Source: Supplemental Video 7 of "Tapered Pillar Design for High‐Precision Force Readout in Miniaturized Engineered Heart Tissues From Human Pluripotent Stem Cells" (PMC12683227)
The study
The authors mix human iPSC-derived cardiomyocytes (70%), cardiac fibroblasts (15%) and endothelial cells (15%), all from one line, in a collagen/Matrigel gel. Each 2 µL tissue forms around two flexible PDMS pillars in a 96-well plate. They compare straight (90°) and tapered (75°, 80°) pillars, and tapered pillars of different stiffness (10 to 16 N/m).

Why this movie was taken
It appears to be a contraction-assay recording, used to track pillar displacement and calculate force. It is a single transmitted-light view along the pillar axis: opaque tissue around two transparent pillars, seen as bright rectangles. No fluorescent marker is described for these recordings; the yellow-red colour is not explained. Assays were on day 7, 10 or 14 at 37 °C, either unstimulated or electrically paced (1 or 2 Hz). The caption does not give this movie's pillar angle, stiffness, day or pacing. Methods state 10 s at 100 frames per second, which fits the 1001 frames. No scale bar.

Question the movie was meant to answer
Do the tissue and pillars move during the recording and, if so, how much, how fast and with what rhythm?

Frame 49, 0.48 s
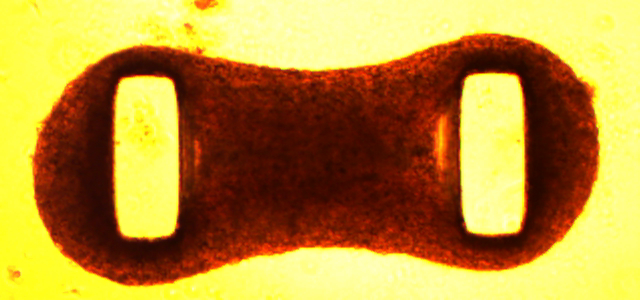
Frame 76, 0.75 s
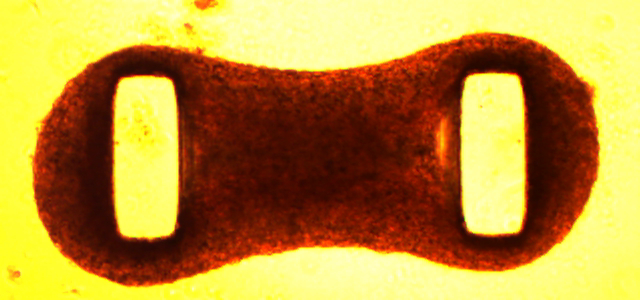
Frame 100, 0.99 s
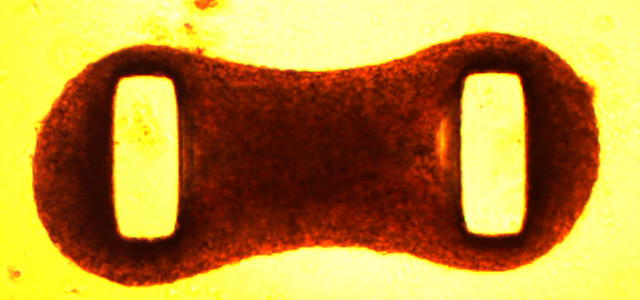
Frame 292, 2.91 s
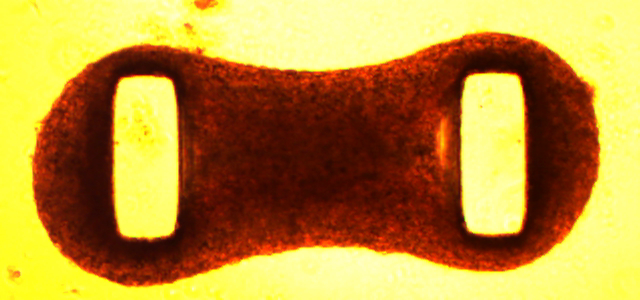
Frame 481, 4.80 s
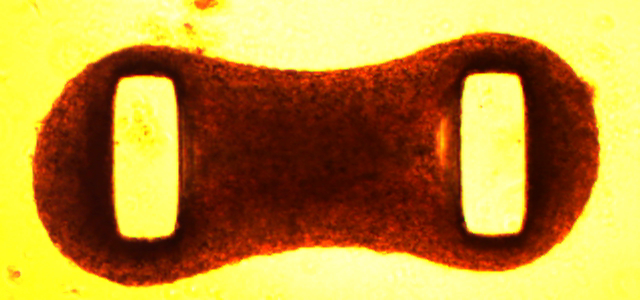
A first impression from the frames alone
Waist widening fits about 2% tissue shortening, five times what pillar spacing reports. The notes measured three quantities: pillar spacing falls by about 0.4%, tissue beside the inner faces travels about twice as far as each pillar leans, and the waist widens by about 1%. If the tissue keeps its volume and widens equally in width and thickness, 1% widening implies about 2% shortening, whereas 0.4% shortening would give only about 0.2%. The width is a check that does not depend on tracking tissue beside the pillar edge, and it agrees with the larger shortening. So much of the muscle's shortening is probably taken up locally, by tissue drawing off the inner face, by stretch of passive collar tissue, or by the tissue sitting at a different pillar height from the outline tracked. The first two would make twitches less isometric than pillar motion suggests. The third would bias displacement-based force and could depend on pillar taper.

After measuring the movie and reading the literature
Heart strips shorten far more than pillars show
In each paced beat the middle of this lab-grown heart strip shortens by about 2% and its waist widens by 0.9%, while the pillars used to read its force approach by only 0.4%, because the zones beside the pillars lengthen; six of six tissues measured did the same.

A heart strip between two flexible pillars is usually read through the pillars alone: their lean gives the force. The first reader saw the waist widen more than so small a lean should allow and inferred that the muscle shortens several times more than the pillars report. Three things cannot be tested here: thickness, the tissue's height on the pillar, and pillar taper, because there is no side view and no movie states its geometry.

The observation holds. Over ten beats at 1 Hz, pillar spacing falls 0.36% (0.42% between inner faces) and the waist widens 0.90%, far above noise. Texture tracking gives 1.6-2.1% shortening depending on window, with zero strain between rest images and correct recovery of imposed 0.4% and 2%. The reader's refutation, 0.4% on average, is not met between the end zones. Over the whole distance between faces the average is 0.4% by definition; the point is how unevenly it is shared.

Tissue 45 px inside each face moves about 3.4 times as far as the pillar, so the end zones lengthen while the core shortens. Counted at the same positions, this is true in six of six tissues and 12 of 12 end zones, one barely (+0.28 px); 66-84% of core shortening is absorbed at the ends. In this movie a bright slit at the right pillar also widens from its tissue side, but two tissues without such a slit lengthen too. That the ends lengthen is seen; that they are passive, or that the slit is a cell-poor gap, is inferred.

Some measurements go against parts of the story. Twice the widening brackets shortening in only two of six tissues and overshoots badly in two, so width is not a dependable check. The height explanation is disfavoured, not excluded: tissue close behind the pillar keeps pace with the outline at 10 of 12 pillars, but two left pillars differ by 1.7 and 4.1 times, and tissue further behind moves more in several tissues. One side limb does not share the end motion. Force passes in series through the ends, so the pillar reading may still be right (inference).

The source paper's six figures, and the supplements available, show only pillar-derived force, velocity and work, passive tension and static area; its model is a single spring. It mentions incomplete adhesion on straight pillars. The nearest work, MicroBundleCompute, already sets pillar tracking beside uneven tissue strain and suspects attachment. What remains new is the measured share in this platform: a new case of a known kind. A side view, and this ratio in tissues of known taper and stiffness, would decide.

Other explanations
1. Tissue at a different pillar height from the tracked outline (force bias). About 12%; cannot be settled without a side view. Test: tissue 14 px behind each outer face should outrun the outline. At 10 of 12 pillars it does not (ratio 0.5-1.3). Against my reading: Video 2 left is 4.1 times and Video 4 left 1.7 times its outer edge, though 1.3 and 1.0 times the pillar-centre motion, and inner and outer edges disagree there (Video 2: 1.00 against 0.19 px). At 30 px behind, tissue exceeds the outline clearly in several tissues (Video 1 right 3.1 times, Video 6 left 2.6, Video 8 left 2.3, Video 4 left 1.7); caps contracting towards the pillar could do this, untested. In the main movie both distances give 0.6-0.8 of the outline. One lever-arm factor also cannot explain a change over 30 px along the strip.
2. Focus change or rolling. About 5%. Against: both edges move out (-0.83, +0.75 px), interior eyy is +0.74%, correlation 0.94. For: the lower edge sharpens, 3.3 to 2.1 px, and the strip swings sideways early in the beat.
3. Tracking noise or display artefact. Below 2% (nulls, synthetic warps).
4. Constant volume with equal widening and thickening, as a gauge of length. Twice the width against regional strain and point strain: main 1.80 v 1.64/2.13; Video 8 1.92 v 1.55/2.18; Video 6 1.55 v 1.12/1.29; Video 1 2.04 v 1.10/1.68; Video 4 2.88 v 1.41/1.86; Video 2 4.59 v 1.26/2.19. It brackets in 2 of 6, overshoots in 4, badly in 2. So the reader's width argument gave the right answer here but is not a reliable independent check.

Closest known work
Nearest: PMC10965069 (MicroBundleCompute; passages opened). Same: brightfield texture tracking of hiPSC cardiac microbundles on pillars, pillar tracking set beside tissue tracking, heterogeneous strain including positive axial strain, pillar-tissue attachment suspected as a cause. Differs: the passages read give no ratio of core shortening to pillar approach and no end-zone lengthening; its positive-strain example is at the centre (necking). Its S2/S3 strain maps were not viewed and may show similar ends.
PMC13492994 (passages opened): strain and pillar force in 670 fibroTUG tissues; same approach, other platform; ratio not in the passages returned.
PMC11825004 (ForceTracker; passages opened): describes the cell-free V-shape at the inner face and masks it for detection; not treated as compliance.
PMC12895230 (embedded stress gauges; passages opened): pillars report only global force, lateral stress higher near pillars; stress, not twitch shortening.
PMC12683227 (source; opened): single-spring model.
Central shortening against compliant ends in fixed-end muscle is established knowledge (recalled; one search found no open paper).
Left as new: the measured share (66-84%) in six tissues of this platform.

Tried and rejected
- First dense correlation run gave no output, probably a timeout; rerun on cropped windows.
- 'Three quarters in all six' in my first draft was not counted; counted now: 66-84%.
- My first draft said tissue behind pillars moves with the outline; that holds at 10 of 12 pillars close to the wall, and less well 30 px out.
- Gap opening as sole cause: rejected.
- Width as a general gauge of length: rejected.
- Straight against tapered: not possible. Outlines differ slightly (64.5 x 162 px main; about 67 x 165 Video 2; 70-72 x 152-156 Videos 1, 4, 6, 8) but do not identify the design.
- Video 2's rest null (correlation 1.000) may reflect compression or static frames and is uninformative; near-identical odd and even beats show repeatability, not accuracy.
- Spacing in Videos 2 and 4 depends on the edge used.

